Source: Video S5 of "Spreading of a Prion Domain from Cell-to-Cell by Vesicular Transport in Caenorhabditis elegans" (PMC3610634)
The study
The authors express NM, the prion domain of the yeast protein Sup35, with fluorescent tags in living C. elegans, and examine its aggregation, its effects on the animal and its location in cells over time. R2E2 is a version of NM with extra oligopeptide repeats.

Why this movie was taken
It is live confocal imaging of body wall muscle, which consists of separate mononucleated cells arranged in four longitudinal bands (quadrants). The levamisole-immobilised worm expresses R2E2 tagged with RFP (red) and CFP-tagged RAB-5, an early endosome marker, both in body wall muscle cells. The CFP signal helps tell single muscle cells apart; it appears to be the blue/purple colour here, though the caption gives no colour key. One panel, both channels overlaid. 90 frames per channel, about 2.7 s between overlaid frames, about 4 min by the printed clock. Scale bar 25 µm. Whether frames are single planes or projections is not stated.

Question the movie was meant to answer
Where is the red-labelled protein in and around these muscle cells, and does its distribution change over time?

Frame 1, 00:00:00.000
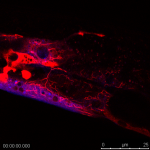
Body wall muscle cells are separate, mononucleated cells that each pair a contractile zone against the body wall with a cell body holding the nucleus and organelles. Their endosomes sort internalised cargo toward recycling or lysosomal degradation, and RAB-5 marks the early stage. Here these cells make R2E2, an aggregation-prone prion domain, and the movie asks which compartments hold it and whether it moves within or beyond them.

At the outset R2E2 is already strikingly uneven. The CFP-rich muscle cell along the body edge contains R2E2 in fine, tangled tubules, among a few RAB-5-bright puncta that are probably early endosomes. Most tubules lack matching RAB-5 puncta, so they may belong to another compartment, perhaps later endolysosomal. In the second CFP-positive cell, tubules surround a round, R2E2-poor region about 6 µm wide, probably the nucleus.

Beside it, R2E2 fills lobed masses with dark, vacuole-like holes and no evident CFP; they could be accumulations in muscle or protein held by another cell or the body cavity. A branched thread under 1 µm thick runs from near these masses to the edge muscle, and scattered puncta occupy CFP-poor tissue. One overlay cannot establish transfer between cells; movement has yet to be tested.

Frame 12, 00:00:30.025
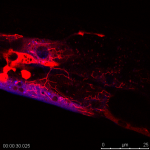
Within half a minute, R2E2 behaves as cargo of a moving tubular compartment, while the large R2E2 masses keep their place. The branched thread beside the edge muscle changes shape: its upper arm bends down and meets a neighbouring strand at about 5-11 s, withdraws by about 14 s, and meets it again from about 27 s. This could be repeated fusion and fission, mere contact, or a tubule entering and leaving the focal plane. Below the thread's base, a straight tubule becomes visible in the edge muscle, and the tubules around the second cell's nucleus rearrange.

The nucleus and larger vacuoles barely shift, so whole-worm motion cannot explain this. Motors pulling membrane along microtubules probably drive it; in fly muscle, tubular lysosomes extend, retract, fuse and divide and need microtubules [PMC4574298], which makes the endolysosomal guess plausible without proving it.

The masses keep their outlines while their small internal holes shift slightly, so their surroundings are not rigid throughout. No R2E2 visibly passes between cells.

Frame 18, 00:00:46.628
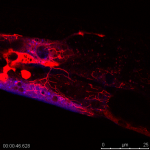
The muscle cells keep remodelling the R2E2 tubules on a scale of seconds, but the branching framework largely holds. At the base of the thread's fork, a side branch joins the trunk by about 33 s and closes a small loop that lasts to 47 s, through contact or fusion. In the edge muscle, the straight tubule that had appeared below is gone by 47 s; it either retracted, broke up or slid out of the focal plane. Beside the second cell's nucleus, strands bend into a wider loop while the nucleus stays put, so the movement belongs to the organelles rather than the worm.

The thread keeps its main fork, and its upper arm stays joined to, or pressed against, the neighbouring strand. Contact lasting about 17 s makes a chance crossing less likely, though it does not prove that membranes fused. Long-lived branch points with mobile side branches would suit a tubular network tethered at some sites and pulled at others, probably along microtubules.

The large R2E2 masses hardly change, so no net flow between them and the tubules is detectable, and transfer between cells remains unseen.

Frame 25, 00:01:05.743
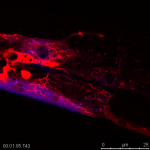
The second muscle cell now holds its R2E2 in a more continuous, polygonal tubular mesh beside the nucleus. The few separate loops seen at 47 s give way, mostly in the last few seconds, to linked strands reaching more than 10 µm from the nuclear edge. Such a mesh could form as motors pull tubules out and their tips fuse with neighbours. However, CFP brightens in the same seconds, the small holes in the adjoining mass shrink, and the thread's trunk dims where it crosses a CFP-positive, R2E2-poor band toward the mass. A slight focal shift may therefore have exposed a network that already existed.

The fork below the trunk keeps its main branches and small loops, so the edge muscle's tubules stay assembled there while their link toward the second cell weakens. Whether that link is thinning or leaving the focal plane cannot yet be told.

RAB-5 does not outline the newly visible mesh, so its early-endosome identity remains unsupported. The large R2E2 masses keep their outlines, with no visible release into the tubules or transfer between cells.

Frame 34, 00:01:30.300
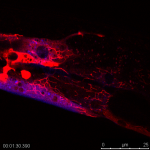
The edge muscle loses, or tilts out of view, the R2E2 trunk that linked its fork to the strand beside the mass. The trunk, about 4 µm long, falls to about a quarter of its earlier contrast by 71 s and does not recover. The strand stays sharp, but a CFP-positive, R2E2-poor band has come into view where the trunk crossed, so a focal shift could account for part of the loss. A fainter, thinner thread hangs from the strand about 2 µm along, reaches toward the fork at about 71-76 s, and then remains as a short stub. The link may thus have slid or been replaced rather than simply broken. The fork keeps its triangular loop, while the stump above its apex shortens.

The second cell's mesh lasts the whole interval, its strands bending beside a stationary nucleus, so it was no momentary alignment. Around the fainter nucleus in the CFP-poor tissue, by contrast, a tubule loop breaks into short pieces, through fission or movement out of plane.

RAB-5 puncta stay near the second nucleus without tracing the tubules. The large R2E2 masses hold their outlines while their small holes shift, and no R2E2 is seen passing between cells.

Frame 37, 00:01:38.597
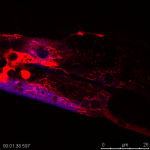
The edge muscle keeps its R2E2 fork with the triangular loop it has carried for the past half minute, while the stump above the apex fades and the side strands on the right spread by 96-99 s. The loop's persistence points to stable junctions, with local pulling or a change of depth altering the branches around it.

In the second cell, strands curving along the nucleus sharpen while the mesh farthest from it fades. This is probably not disassembly alone: the haze of R2E2 in that end of the cell dims too, as do the base of its slender process and the tip of the edge muscle, suggesting a slight change in focal plane or tilt. That weakens any reading of the mesh's comings and goings as pure growth and loss.

A short R2E2-rich piece remains against a bright RAB-5 punctum in the edge muscle, as it has since the start. It could be an endosome contact carrying cargo, or one compartment holding both, but lasting apposition alone cannot show exchange. The large masses hold, and no transfer between cells is visible.

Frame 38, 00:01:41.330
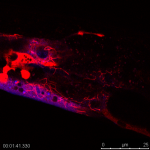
The muscle cells keep rearranging R2E2 tubules within a single 2.7 s step, though part of this change is probably a continuing slight shift in focal plane. In the second cell, the strand beside the nucleus now outlines a small, clear loop while the nucleus stays put, as expected if a tubule bends back and touches or fuses with itself. The mesh farther from the nucleus fades again, and the neighbouring mass shows more holes, both consistent with a changed plane.

In the edge muscle, the fork's narrow triangle opens: its apex and right limb remain, but the left limb dims and strands beside its base now frame rounder loops. Deeper in this cell, tubules border a more distinct elongated, R2E2-poor patch of CFP-positive cytoplasm. The short stub below the strand leaving the R2E2 mass becomes a curved side branch about 3 µm long, by extension or by entering focus.

The R2E2 piece stays against its RAB-5 punctum through the change of plane, as it has from the start, but exchange is not shown. No R2E2 visibly crosses between cells.

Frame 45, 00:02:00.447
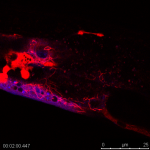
An R2E2 tubule passes from the strand beside the mass to the edge muscle's fork. The strand's side branch lengthens by 104 s and meets the fork's apex by about 107 s; by about 110 s its upper end has let go of the strand, leaving a gap of about 2 µm, while its lower end stays on the fork. The free end then swings, coming close to the strand again near 117-120 s. Motor-driven extension with reversible contact, or fusion and fission, would explain this order. Membrane tubules normally remain inside one cell, so either both parts belong to the same cell or two cells' tubules merely overlap; the brief link is not evidence of transfer. The strand's far end fades meanwhile, leaving an isolated punctum.

The second cell's small loop persists beside its nucleus, so it was no fleeting bend. The R2E2 piece also stays against its RAB-5 punctum.

The masses no longer fully hold their outlines: the round body gains a visible neck to the lobe above. Haze there brightens gradually while the second cell dims, so a focal shift or tilt is likelier than fusion.

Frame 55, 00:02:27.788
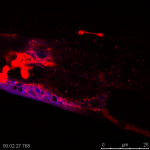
The second muscle cell takes apart the small R2E2 loop beside its nucleus. The loop is still closed at 126 s, opens into a short fork by 134 s and shrinks to a stub by 148 s. The nucleus stays put and strands just below it remain visible, which favours local fission or retraction over a focal shift alone. Around the faint nucleus in the CFP-poor tissue, by contrast, a narrow R2E2 loop keeps both of its limbs throughout, so tubules near different nuclei are remodelled at different rates.

The tubule held by the edge muscle's fork reaches toward the strand, falls short of it until about 140 s, then curves up and meets it by about 142 s. Growth followed by contact would do this, though the fork and strand both dim afterwards. The cell's tip also fades, so loss of focus probably contributes to that dimming.

The round R2E2 body's neck broadens gradually, still consistent with tilt, though slow coalescence is possible. The R2E2 piece stays against its RAB-5 punctum, suggesting a stable association. No transfer between cells is visible.

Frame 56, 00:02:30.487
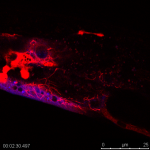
The muscle cells probably did little in these 2.7 s: R2E2 structures sharpen together across both cells, as expected if the tissue tilted or settled back toward the focal plane. In the edge muscle, the dim strand and fork return as one continuous branched line, and the cell's tip brightens; the dimming at 148 s was therefore mainly loss of focus, not disassembly. Beside the second nucleus, now more crisply outlined, separate R2E2 spots resolve into a small arch, so some apparent fragments were one tubule cut by the optical section.

The stub beside that nucleus stays a stub even as focus improves, which favours a real opening of its loop, though a part lying at another depth could still be hidden. Around the faint nucleus in the CFP-poor tissue, the narrow loop keeps both limbs.

The round R2E2 body's shoulders become more distinct and small holes reappear in the lobe below the second nucleus, which weakens slow coalescence. The R2E2–RAB-5 contact persists, and no transfer between cells is seen.

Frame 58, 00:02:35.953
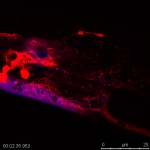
The second muscle cell carries its R2E2 stub back out into an arch beside the nucleus. The stub begins to curve at 153 s and by 156 s bends around a faint round area, following part of the earlier loop's track. A tubule regrowing there would do this, but the same few seconds bring up fine strands farther from that nucleus and a crisper mesh below it, so refocusing is at least as likely. The closed loop itself does not come back as focus improves, so its opening was probably real.

In the edge muscle, the link between fork and strand parts near the bend at 153 s and is whole again by 156 s, a break of one frame that suits a brief release of contact or a dip out of plane. The fork's side arms sharpen, and the strand runs on beyond its bend for several micrometres, through extension or refocusing. On the nucleus's other side, the small arch becomes irregular and spotty while its surroundings stay sharp, which favours local rearrangement.

The round R2E2 body loses much of its hazy neck, arguing further against coalescence. The R2E2–RAB-5 contact persists, and no transfer between cells is seen.

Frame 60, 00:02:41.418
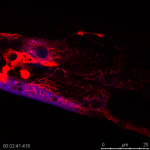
The edge muscle's fork and the strand leading toward the R2E2 mass come apart. They are still joined at 159 s, but by 161 s a gap of roughly 1-2 µm separates the strand's blunt end from the fork's apex. Both sides stay sharp, so release of a contact or fission fits better than general defocus, although a short stretch could have dipped out of plane. The link had held since about 142 s apart from one brief gap near its bend at 153 s, so it was probably a reversible junction.

In the second cell, the arch beside the nucleus persists and a wider arc sharpens beyond it. Finer strands also emerge in the CFP-poor tissue, so refocusing probably contributes. Yet the small arch on the nucleus's other side breaks into spots, which suggests local remodelling. The loop beside the faint nucleus loses contrast but keeps both limbs.

The large R2E2 masses keep their main outlines, and the R2E2–RAB-5 contact holds. No R2E2 visibly moves from the masses into the tubules or between cells.

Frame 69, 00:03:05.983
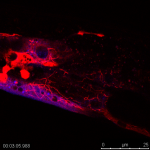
The edge muscle moves the break in its R2E2 network: by 164 s the strand's near half is again continuous with the fork, and a gap has opened at its bend instead, leaving the far half as a separate, still bright piece of about 4-5 µm. Such a quick exchange of break points suits contacts that form and release, though short dips out of plane could mimic it. The near half reaches up toward the bend again by 178-186 s without clearly rejoining the far piece, so the break there lasts about 20 s and may be real scission. The fork meanwhile loses many short side branches and keeps a long limb toward the cell's tip, as expected if tubules retract or merge along one track.

In the second cell, the arch's outer part and the wider arc beyond it fade along with the surrounding haze, so a focal shift probably contributes. In the CFP-poor tissue, a tubule end stays curled as a hook or small ring.

Beside the round R2E2 body a hazy patch brightens gradually, probably deeper material entering focus. The RAB-5 contact holds, and no transfer between cells is visible.

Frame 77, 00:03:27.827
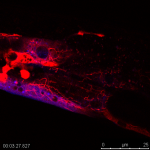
The edge muscle's fork lets go of the near half of the R2E2 strand, which withdraws toward the second cell's side. It still runs from the fork toward the far piece at 189 s; by 191 s its lower end is free of the fork, by 194 s only the part near the far piece remains, and by 197 s it is a short, thick stub hanging there. Release at the fork followed by recoil or motor pull would give this order. The fork stays sharp and keeps the arch it already had, about 3 µm wide, which argues against general defocus, though part of the strand may have swung out of plane. The far piece dims and shortens in view.

In the second cell, the arch beside the nucleus persists and fine strands beyond it return, so their earlier fading was probably mostly focal. In the CFP-poor tissue, the curled tubule end loses its clear ring shape, while a longer tubule lines up nearby.

The large masses hold their main outlines and the RAB-5 contact remains. Shortening of a tubule toward the second cell's side is not transfer, because no membrane boundary is visible and no R2E2 is seen to gain there.

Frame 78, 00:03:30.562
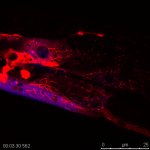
The muscle cells mostly come back into focus over these 2.7 s. In the second cell, the R2E2 strands beyond the nucleus sharpen into a connected, branching mesh just as the nuclear edge and the base of the cell's slender process become clearer, so little of this mesh is likely to be new growth. Near the tip of the adjoining R2E2 mass, the far piece of the strand reads again as one curved tubule about 5-6 µm long, so its earlier dimming was largely a matter of depth.

The near half does not return with the better focus and only its stub hangs from the curved tubule, which supports its real withdrawal. The fork's arch keeps its outline beside the edge muscle, so this junction outlasts the link it once carried.

The R2E2–RAB-5 contact persists and the large masses hold. No R2E2 visibly crosses between cells.

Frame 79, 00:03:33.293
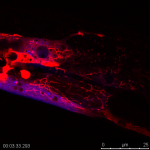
The second muscle cell keeps its R2E2 mesh for another 2.7 s, and strands beyond the nucleus now outline more clearly closed polygons. Tubule tips touching or fusing could close them, but CFP also brightens and tubules in the CFP-poor tissue sharpen into a branched piece, so further settling of focus probably explains much of this.

In the edge muscle, the fork keeps its arch, a neighbouring loop sharpens on its left, and a faint short strand shows above the apex. These may be tubules newly brought into the plane as much as new connections, and the lost near half does not clearly return. Near the tip of the R2E2 mass, the curved tubule persists as one piece, its free end hooking more sharply.

The R2E2–RAB-5 contact and the large masses hold, with no visible transfer between cells.

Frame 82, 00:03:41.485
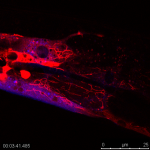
The edge muscle's R2E2 fork gains visible loops around an arch that itself persists. From 216 to 221 s strands cross inside the arch and the loop on its left becomes clearer, while a faint stem rises from the apex toward the CFP-positive band. Short tubules bending, touching and perhaps fusing could produce this, but R2E2 and CFP brighten across the field, so some strands were probably already there. Near the tip of the R2E2 mass, the curved tubule loses its hooked end and straightens, by retraction or by dipping out of plane.

The second cell's mesh brightens into rounder, more numerous loops beyond a stationary nucleus, while the base of the slender process also strengthens. A shift in focal plane therefore probably adds to any remodelling. In the CFP-poor tissue, separate strands likewise appear as longer linked tubules with a new loop.

R2E2 at the edge muscle's tip now reaches the adjoining process, but adjacency is not transfer. The large masses and the R2E2–RAB-5 contact persist.

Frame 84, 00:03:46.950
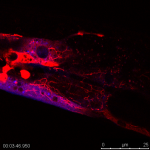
The muscle cells hold nearly still to 224 s, then change everywhere by 227 s, which points to a small tilt or focal shift more than to simultaneous remodelling. In the second cell, the outer R2E2 mesh fades and only strands nearest the nucleus remain, while the nuclear edge sharpens. The slender process dims at its base but brightens farther out, and holes reappear in the adjoining mass. The long tubules in the CFP-poor tissue also break into short pieces. The extra loops and linked tubules seen at 221 s were therefore probably largely brought in by focus.

The edge muscle's fork keeps its main arch while the strands inside it and the stem above it fade, and limbs from its base run toward the cell's tip. A skeleton that survives the shift is likely the more stable part of this tubular network.

The edge muscle's tip dims, so R2E2 no longer appears continuous with the adjoining process, which weakens that apparent bridge. The R2E2–RAB-5 contact survives the shift, and no transfer between cells is visible.

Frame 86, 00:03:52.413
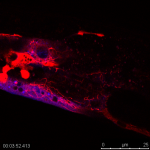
The tilt or focal shift that began by 227 s probably continues through 230 and 232 s, revealing a different layer, rather than the cells dismantling their networks together. In the second cell, CFP falls mostly by 230 s and the outer R2E2 mesh keeps dimming to a hooked strand beside the nucleus. The nuclear edge softens, the slender process loses its base and tubules in the CFP-poor tissue fade too. The adjoining mass shows clearer holes, and the hazy patch near the round R2E2 body brightens.

In the edge muscle, the elongated R2E2-poor, CFP-positive patch seen around 101 s is again distinct, alongside a fading mesh and more holes in the mass. This suggests a lasting structure that this layer cuts through, perhaps the edge of that cell's nucleus. The fork's arch loses its left side and remains as an open hook; retraction is possible, but the focal change makes it uncertain.

The R2E2–RAB-5 contact persists through this shift, supporting a stable association. The large masses remain, and no transfer between cells is visible.

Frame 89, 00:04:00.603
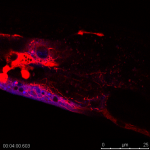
The muscle cells largely settle in the new focal layer by about 235 s, while individual R2E2 tubules still change. In the edge muscle, the fork's open hook narrows to a dim peak by 238 s. A faint left limb is visible again, so retraction was not the cause of its earlier loss, or at least not the whole cause. Beside the second nucleus, the hooked strand shortens to a bar while the nucleus stays put, by retraction or by dipping out of plane. Strands in the CFP-poor tissue also dim.

The neck between the round R2E2 body and the lobe above brightens again, as it did with earlier shifts. Its coming and going favours an existing bridge moving through focus over progressive coalescence. The elongated R2E2-poor patch and the R2E2–RAB-5 contact persist.

Over four minutes, the movie shows two behaviours of R2E2: mobile in a tubular compartment of unproven identity, and largely static in dense masses. It captures no clear transfer between cells, which does not exclude slower or out-of-plane transfer.

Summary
Body wall muscle cells hold R2E2 in two forms: a moving tubular compartment and dense masses that barely move. From 0 s, tubules thread the edge muscle and ring the second cell's R2E2-poor nucleus, while lobed masses with round holes lie between them. Most tubules lack RAB-5. The trunk joining the edge muscle's fork to a strand beside the mass fades by 71 s, as the focal layer shifts slightly. A side branch from that strand then meets the fork by about 107 s, lets go of the strand by 110 s and rejoins it by 142 s. The link breaks at the fork at 161 s and at its bend from 164 s. By 191 s it has left the fork, and by 197 s only a stub hangs from the strand. The fork's own arch persists. Motors pulling membrane, with reversible contact, fusion and fission, probably drive this. The second cell's outer mesh comes and goes (66, 99, 211 and 241 s) together with field-wide changes in CFP, so much of that is probably tilt. The masses keep their main outlines.

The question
Partly answered. R2E2 lies in tubules within both CFP-rich muscle cells, in dense masses of uncertain location, in puncta and short tubules in CFP-poor tissue, and more evenly in the slender process beyond the edge muscle (0 s). It is scarce in the second cell's nucleus. Its fine distribution changes within seconds, best shown by the fork and strand at 0, 107, 156, 164 and 197 s. Large-scale distribution hardly changes, as the masses show. Focal shifts, clearest near 66, 101, 150-161, 211 and 227-235 s, limit claims of gain or loss. A companion movie of 3 µm stacks shows similar tubules lengthening and branching, so such remodelling is probably not all focal. No R2E2 clearly passes between cells; without membrane outlines or depth, transfer is neither shown nor excluded.

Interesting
1. The R2E2 tubules largely lack RAB-5 and repeatedly join and separate. They could be tubular lysosomes or autolysosomes holding undegraded R2E2; fly muscle has a tubular lysosome network that extends, retracts, fuses and divides and needs microtubules [PMC4574298]. The dynamics are fairly certain, the identity is a guess. Test with LMP-1, RAB-7 and LGG-1 markers, faster z-stacks and microtubule disruption.

2. One R2E2 piece stays against a RAB-5 punctum for the whole movie, through every focal shift, dimming but not leaving around 65-90 s. This could be a tethered endosome or one mixed compartment. Persistence is clear, exchange unknown. Test with super-resolution imaging and photoconvertible R2E2.

3. The masses enclose vacuole-like holes and lack evident CFP, and R2E2 is too bright there to reveal internal flow. They could be aggregates in muscle excluding organelles, or R2E2 held outside it. Their stability is clear, their location uncertain. Test with a muscle membrane marker, FRAP and electron microscopy.

